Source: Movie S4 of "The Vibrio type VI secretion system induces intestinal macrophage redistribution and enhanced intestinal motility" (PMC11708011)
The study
The authors colonize initially germ-free zebrafish larvae with a zebrafish-native Vibrio, either wild type or mutant, and use live imaging to test how the bacterial type VI secretion system (T6SS, a syringe-like apparatus) affects the host gut, its movements and its immune cells.

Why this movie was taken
It is one of a set comparing gut movements under two bacterial conditions. This live 6-day-old larva was inoculated at 5 days post-fertilization with Vibrio ∆ACD, which lacks the actin crosslinking domain of the T6SS spike protein VgrG-1, and filmed 24-30 h later. The view is label-free differential interference contrast (DIC) of a segment of the posterior intestine. Cyan arrows are computed by image velocimetry: they show the direction and relative speed of local tissue motion at a grid of points along the gut. They are not a stain. Recording was at 5 frames per second for 5 min; this file has about one frame per second, with the clock running from 0 to 299 s. Scale bar 100 µm.

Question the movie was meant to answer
How does the gut wall move over time in a fish carrying this mutant, in what direction, how strongly and how often?

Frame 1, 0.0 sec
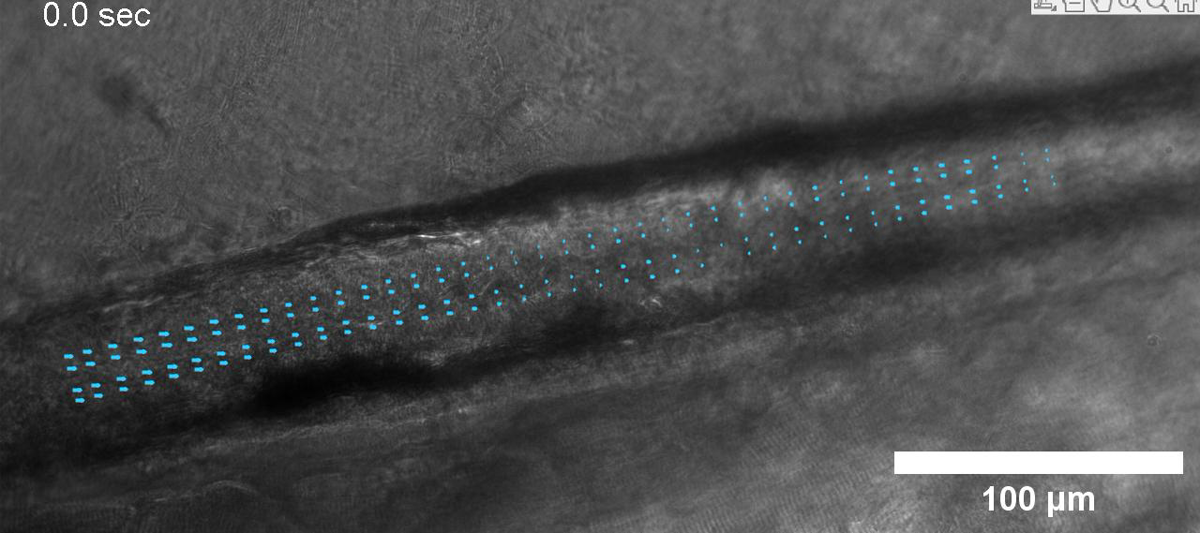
The posterior intestine of a live larva crosses the view as a tube, its granular, light-textured tissue flanked by darker margins. In larval zebrafish, an epithelium surrounds the lumen and is wrapped by circular and longitudinal smooth muscle. Enteric neurons coordinate this muscle, with interstitial cells of Cajal helping to pace it: circular fibres narrow the tube, longitudinal fibres shorten it, and contractions travelling along it mix and move its contents. None of these cell types is labelled here, so muscle activity must be read from tissue displacement.

The experiment asks how this motor system behaves when the resident Vibrio retains its T6SS but its VgrG-1 spike lacks the actin crosslinking domain. In earlier work with human-derived *Vibrio cholerae*, that domain was needed for T6SS-driven strengthening of larval gut contractions; whether it matters for this native strain cannot be judged from one fish.

At 0 s the gut is in gentle, uneven motion. One end of the measured segment shifts along the gut axis toward the middle, where the vectors shrink almost to points; modest motion reappears near the other end. This gradient suggests slight local shortening, probably part of a weak contraction or its relaxation. Later frames must show whether it propagates and repeats.

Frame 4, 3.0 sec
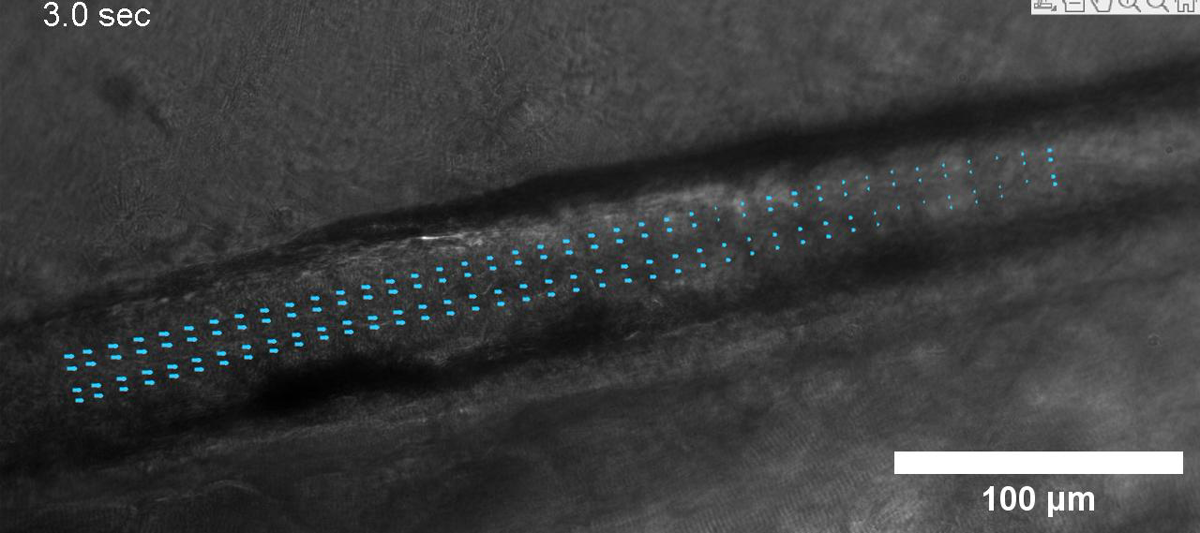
The gut is moving inward along its length from both ends while its tube slims, so it is probably settling after a contraction that began before the recording. At 1–2 s the previously quiet far end of the measured segment moves toward the middle, then falls almost still by 3 s. Meanwhile motion at the opposite end continues toward the middle and spreads inward, until roughly half the segment or more shifts together. Opposing flows separated by a nearly still zone mean that the tissue between them is being compressed lengthwise.

Over the same seconds the two gut margins draw together by roughly 0.5–1 µm along the far two-thirds. That is too little and too widespread for a ring-like circular constriction. It is also the opposite of the thickening expected if active lengthwise shortening were building up, so relaxation, or contents moving on, fits better than a new squeeze. Contraction or relaxation just outside the view could also drag tissue along the axis. Three seconds cannot establish a rhythm, and arrow lengths give only relative speeds.

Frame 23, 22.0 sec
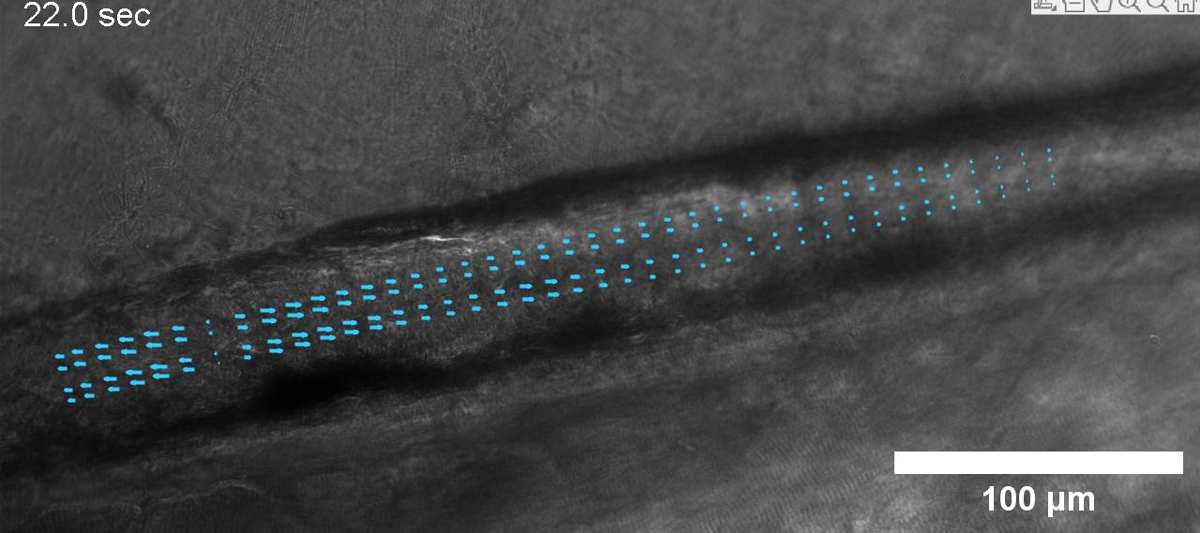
The gut has passed through a quiet phase and launched a strong contraction at 20 s. From 6 to 19 s the wall barely creeps while the tube goes on slimming until about 10 s, so muscle was probably still relaxing. At 20 s nearly the whole segment moves toward the far end at once, fastest about 30–50 µm inside the end that was drawing inward at 3 s (the near end) and slower with distance. Wall ahead of this peak is therefore compressed. At 21 s the outermost wall stops and begins to reverse. By 22 s it moves briskly outward from a nearly still zone about 55 µm inside, while tissue beyond still heads toward the far end.

This divergence means the still zone is being stretched lengthwise. Circular muscle may be squeezing locally and pushing tissue outward, or longitudinal muscle may be relaxing there while its neighbours shorten. The outline does not narrow, which gives no support to a strong circular squeeze.

Weak motion at the far end suggests the movement is damped or has not yet arrived. Two active episodes separated by quiet fit intermittent contractions, but do not establish a period.

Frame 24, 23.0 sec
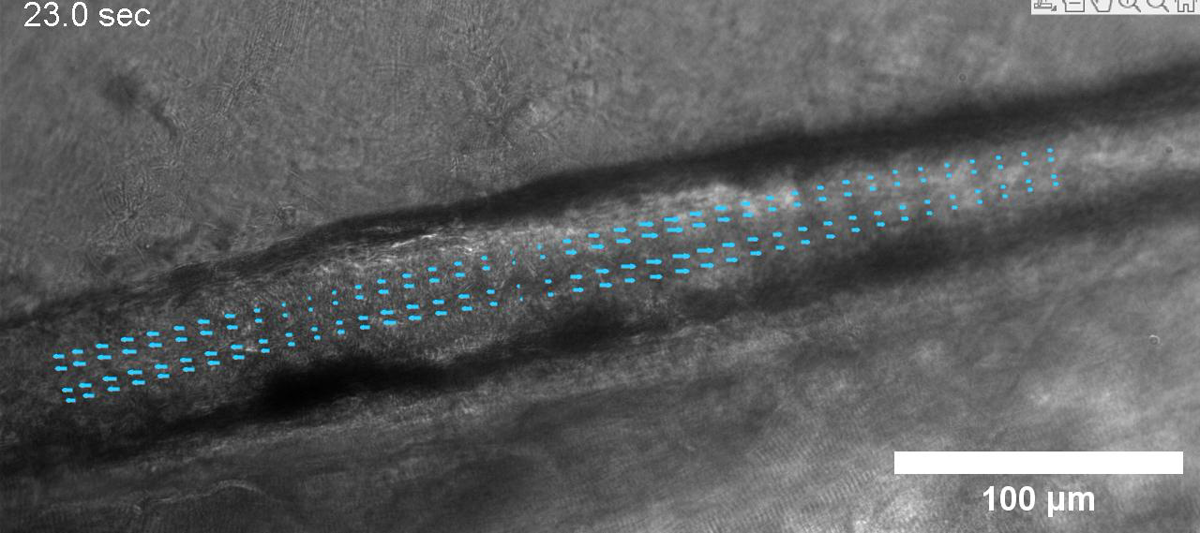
The gut's movement is now travelling along the tube rather than staying local. The nearly still zone from which tissue moves both ways lay near the originally active end at 22 s; one second later it sits around mid-segment, roughly 100 µm farther along. Wall that was being pushed toward the far end has reversed behind it, while tissue just beyond it, barely moving before, is now carried briskly forward. Forward push followed by recoil is what a passing contraction would produce, so this favours a propagating wave over a fixed site of squeezing, although a second site firing in sequence could look similar at this sampling.

Probably circular and longitudinal muscle are being recruited in succession, but the outline still shows no clear constriction. The return flow dips in speed partway along, so the trailing tissue is not recoiling as one piece. The far end remains weakly moving. Without a head–tail landmark, the wave cannot be called anterograde or retrograde.

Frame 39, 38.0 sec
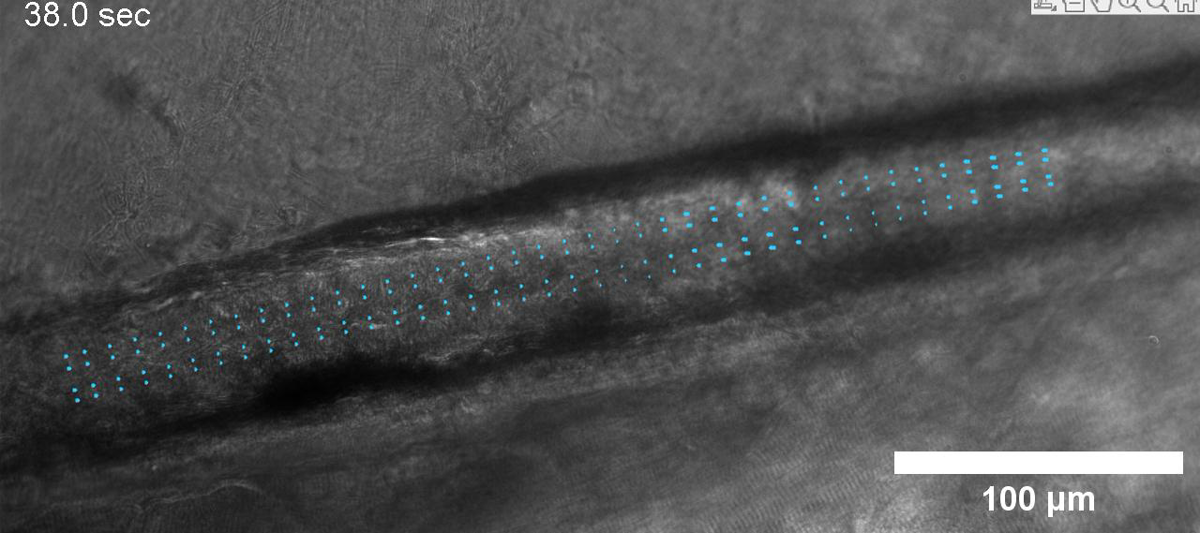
The contraction crosses the whole measured segment, thickening the gut as it passes, then the wall recoils in pulses and settles. By 26 s the far end shifts strongly outward while the near end runs strongly the other way, leaving a weakly moving middle. The boundary ahead of the return flow lies farther along again at 28 s. The two margins move apart by about 1.5–3 µm, first at the near end and about 27 s near the far end, so a thickening front travels with the motion and strengthens the travelling-wave reading.

The return is uneven. Near wall briefly pushes forward again at 24–25 s, and backward flow peaks at 26, 29 and 33 s. A crinkled line near that end, clear at 33–36 s, fits buckling of shortened wall. Thickening with crinkling points to lengthwise shortening, probably by longitudinal muscle, or to contents being pushed in; neither margin shows a circular constriction.

At 35–36 s the near half swings gently forward, and by 38 s only weak motion remains, mostly at the far end. Elastic recoil and relaxation probably contribute to this return. The episode lasts roughly 17 s.

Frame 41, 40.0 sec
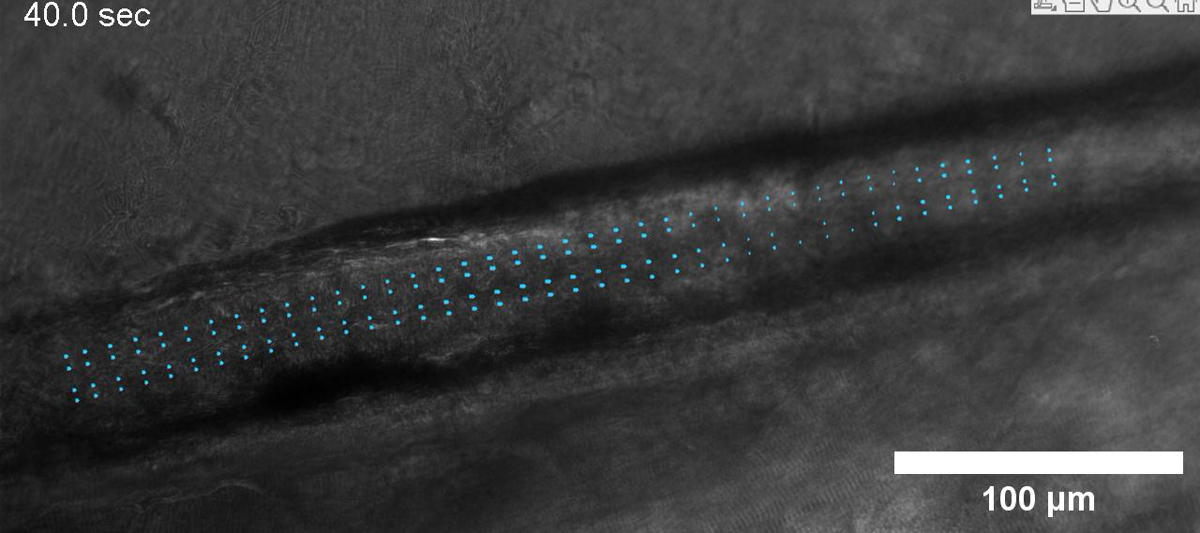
The gut stays in the quiet phase that followed the contraction. From 38 to 40 s the wall only creeps, with vectors close to points along most of the segment, while the far end still drifts weakly backward and its outline and bright streaks hold their places. The slightly livelier patch just beyond mid-segment at 38 s fades by 39 s, and an equally faint one appears nearer the middle at 40 s. Displacements this small could be residual settling, muscle tone or measurement noise, so they do not count as a second wave running back.

The smooth muscle is therefore probably between bursts, with no coordinated shortening large enough to displace the wall. This weakly supports the view that activity here is intermittent, but two seconds of rest cannot set the interval between contractions. The field dims over these seconds only in this annotated copy; the plain recording of the same fish keeps its brightness, so the dimming is display scaling and says nothing about the gut.

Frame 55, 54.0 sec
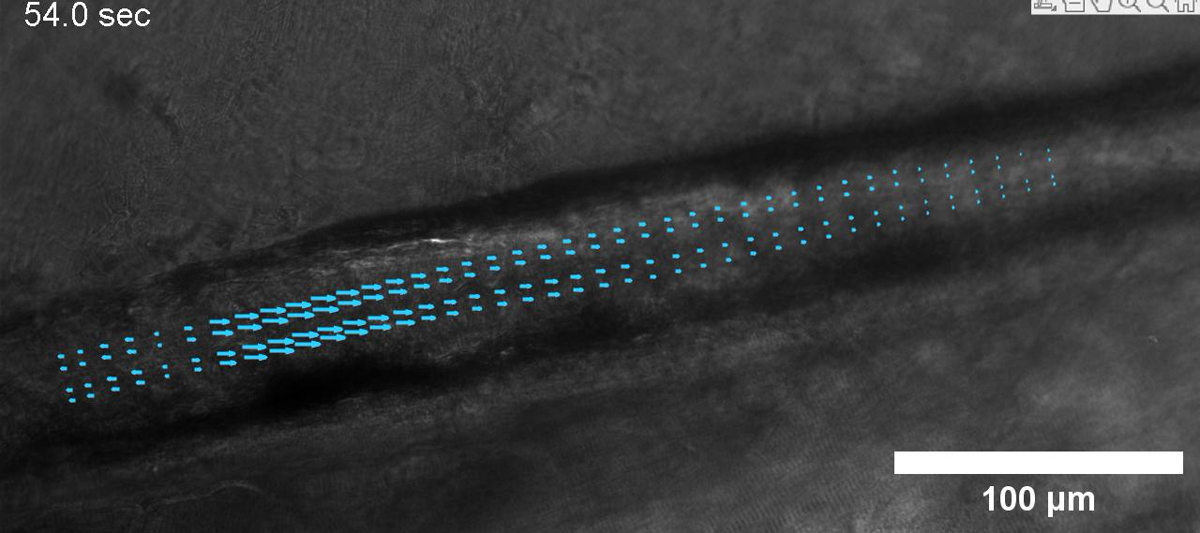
The gut has ended its rest and is launching another contraction from about the same place as the one at 20 s. By 54 s tissue moves apart from a nearly still zone roughly 30–40 µm inside the near end: the outermost wall drifts outward, while wall just inside runs briskly toward the far end, slowing with distance. The still zone is therefore being stretched and the wall ahead compressed, as before.

The rest is not complete stillness. Between about 37 and 51 s wall in the near third creeps 2–3 µm toward the far end, much of it in a gentle shift around 42 s, and the far end hardly moves; slow relaxation or a pull from outside the view could do this. The build-up is then fast. The wall is almost still at 49 s, the near half moves gently toward the middle at 52–53 s, and strong motion follows by 54 s.

Repetition suggests that the enteric neurons and pacemaker cells recruit this muscle recurrently, probably as waves entering from the near side. The two pushes start about 33 s apart, but one interval does not establish a rhythm. This push has not yet been seen to propagate.

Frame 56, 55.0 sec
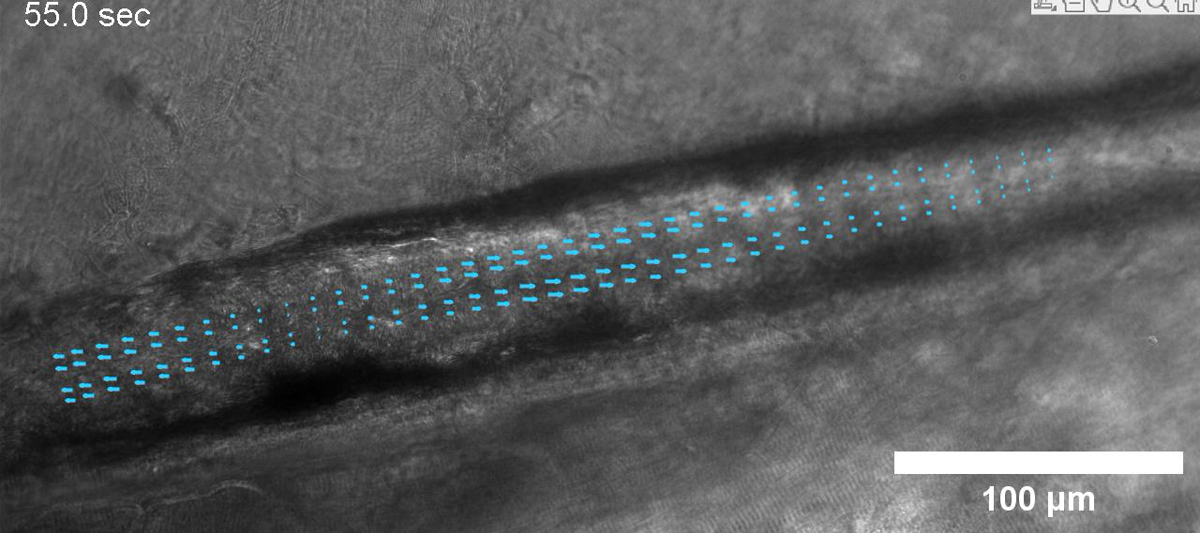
The second contraction is now travelling too, which supplies the propagation missing at 54 s. In one second, the nearly still zone from which the wall moves both ways shifts about 45–50 µm toward the far end. Wall just behind it, which had been driven briskly forward, is now almost still or recoiling, and the near end moves outward faster. The fastest forward motion has passed to tissue around mid-segment, roughly 100 µm farther on, but is weaker than the initial push. The far end still barely moves, so the wall just ahead is being compressed.

Push followed by recoil, starting near the same end as before, strengthens the case for a recurrent wave, probably from enteric neurons and pacemaker cells recruiting muscle in sequence. The weakening peak could mean that force is spreading over more tissue, or that the muscle's brief shortening is already ending. The outline still does not clearly narrow; the overall brightening includes surrounding tissue, so it is not a gut response.

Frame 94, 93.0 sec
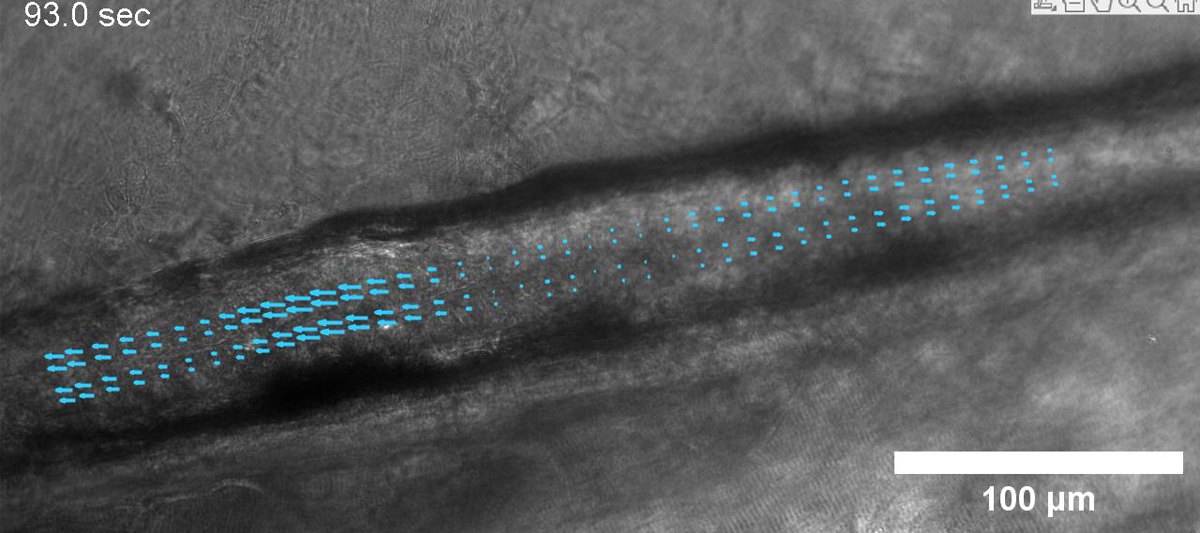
The gut has completed its second contraction, rested, and produced a third, now in recoil. The second wave reaches the far end by 58–59 s, while the near half streams back at 56 and again at 59–60 s. Near wall then swings forward at 61–63 s before a last backward surge runs through its inner part and the middle at 63–65 s. The margins move apart by 2–3 µm as the wave passes, again near end first, so lengthwise shortening or incoming contents thickens the tube. These movements weaken through 68 and 74 s, and the wall barely creeps at 80 s.

The third push starts at 85–86 s about 40–90 µm inside the near end. By 87 s its peak is already around mid-segment, and at 88 s the near end streams back. At 93 s the near third runs strongly outward against a nearly still middle, so the wall between them is being stretched.

Pushes at 20, 53 and 85 s suggest recurrence roughly every half-minute. Enteric neurons and pacemaker cells are probably timing these bursts, with relaxation and elastic recoil helping the return. Bright wall streaks are shorter and more crumpled at 93 s, consistent with local shortening; constriction remains absent.

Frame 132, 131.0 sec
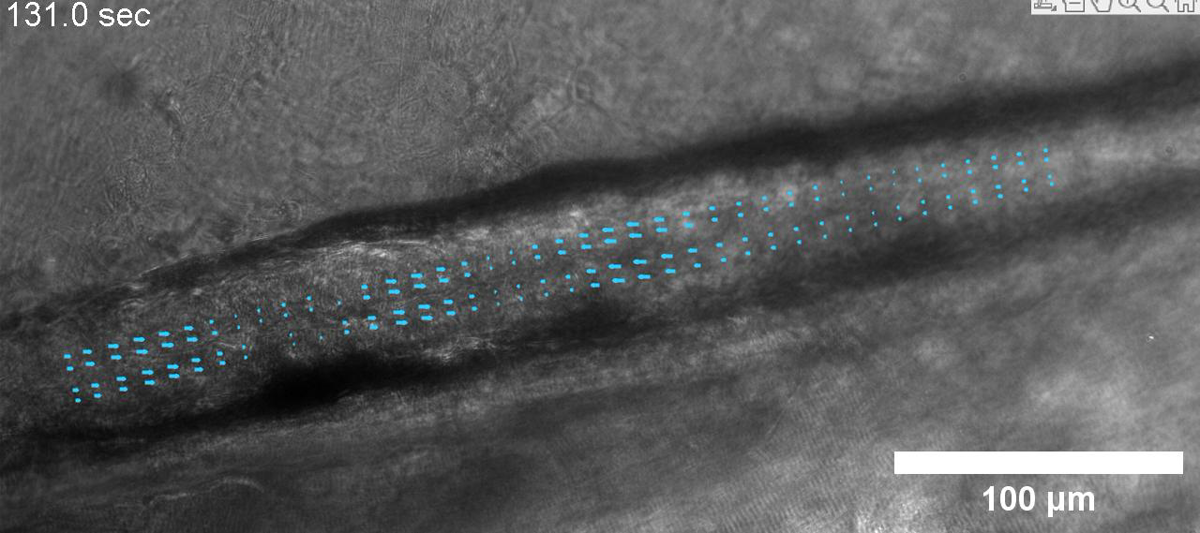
The gut has relaxed from its third contraction, rested, and fired a fourth, repeating the same sequence. At 99 s the near half drifts back toward the middle, and by 112 s the wall is almost still. The push starts at 116 s with the near end itself moving inward, and at 118 s the wall parts about 40 µm inside that end, with tissue beyond driven briskly toward the far end. The push peaks around 200 µm along at 120–121 s. The near third streams outward at 119–120 s, swings briefly forward at 122–123 s, streams outward again at 125 s, then returns gently inward by 131 s against opposing motion beyond mid-segment.

Pushes at 20, 53, 85 and 116 s now support a fairly regular rhythm of 31–33 s. Such regularity suggests a pacemaker; in other larvae, regular gut constrictions about once a minute were attributed to slow waves from interstitial cells (PMC8821699). Neither these cells nor neurons are visible here.

Bright streaks lie long and smooth during rest, then crumple at 125 s as at 93 s, while the tube again thickens by 2–3 µm. Thickening together with crumpling favours real lengthwise shortening and buckling over a focus shift alone.

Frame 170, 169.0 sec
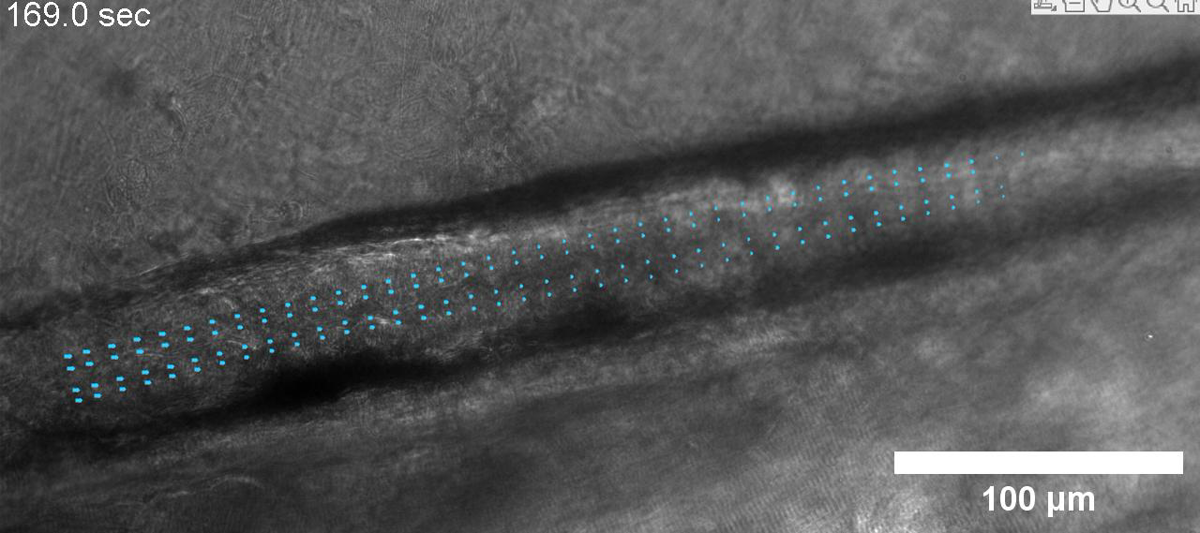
The gut has fired a fifth contraction and is now settling from it. The wall has nearly stopped by 144 s. The push starts at 148–149 s, and at 150 s tissue beyond a still zone about 35 µm inside the near end is driven briskly toward the far end, while the outermost wall drifts outward. By 156 s the near half and more has reversed, fastest some way inside the near end, so the slower outermost wall is being compressed.

Intervals of 31–33 s across five pushes, about two per minute, strengthen the case for pacemaker timing, probably by interstitial cells with enteric neurons.

The wave reaches the far end at 157–158 s, but drives it outward only about half as fast as the first contraction did at 26 s. The near half is pushed about as fast as before, so the wave is probably being damped or conducted less well along the way, not started more weakly. The far half still moves back moderately at 163 s, after the near half has swung inward. Wall streaks crumple at 156 s and straighten again by 169 s, as the wall returns toward its resting length. This reversibility supports elastic recovery and muscle relaxation.

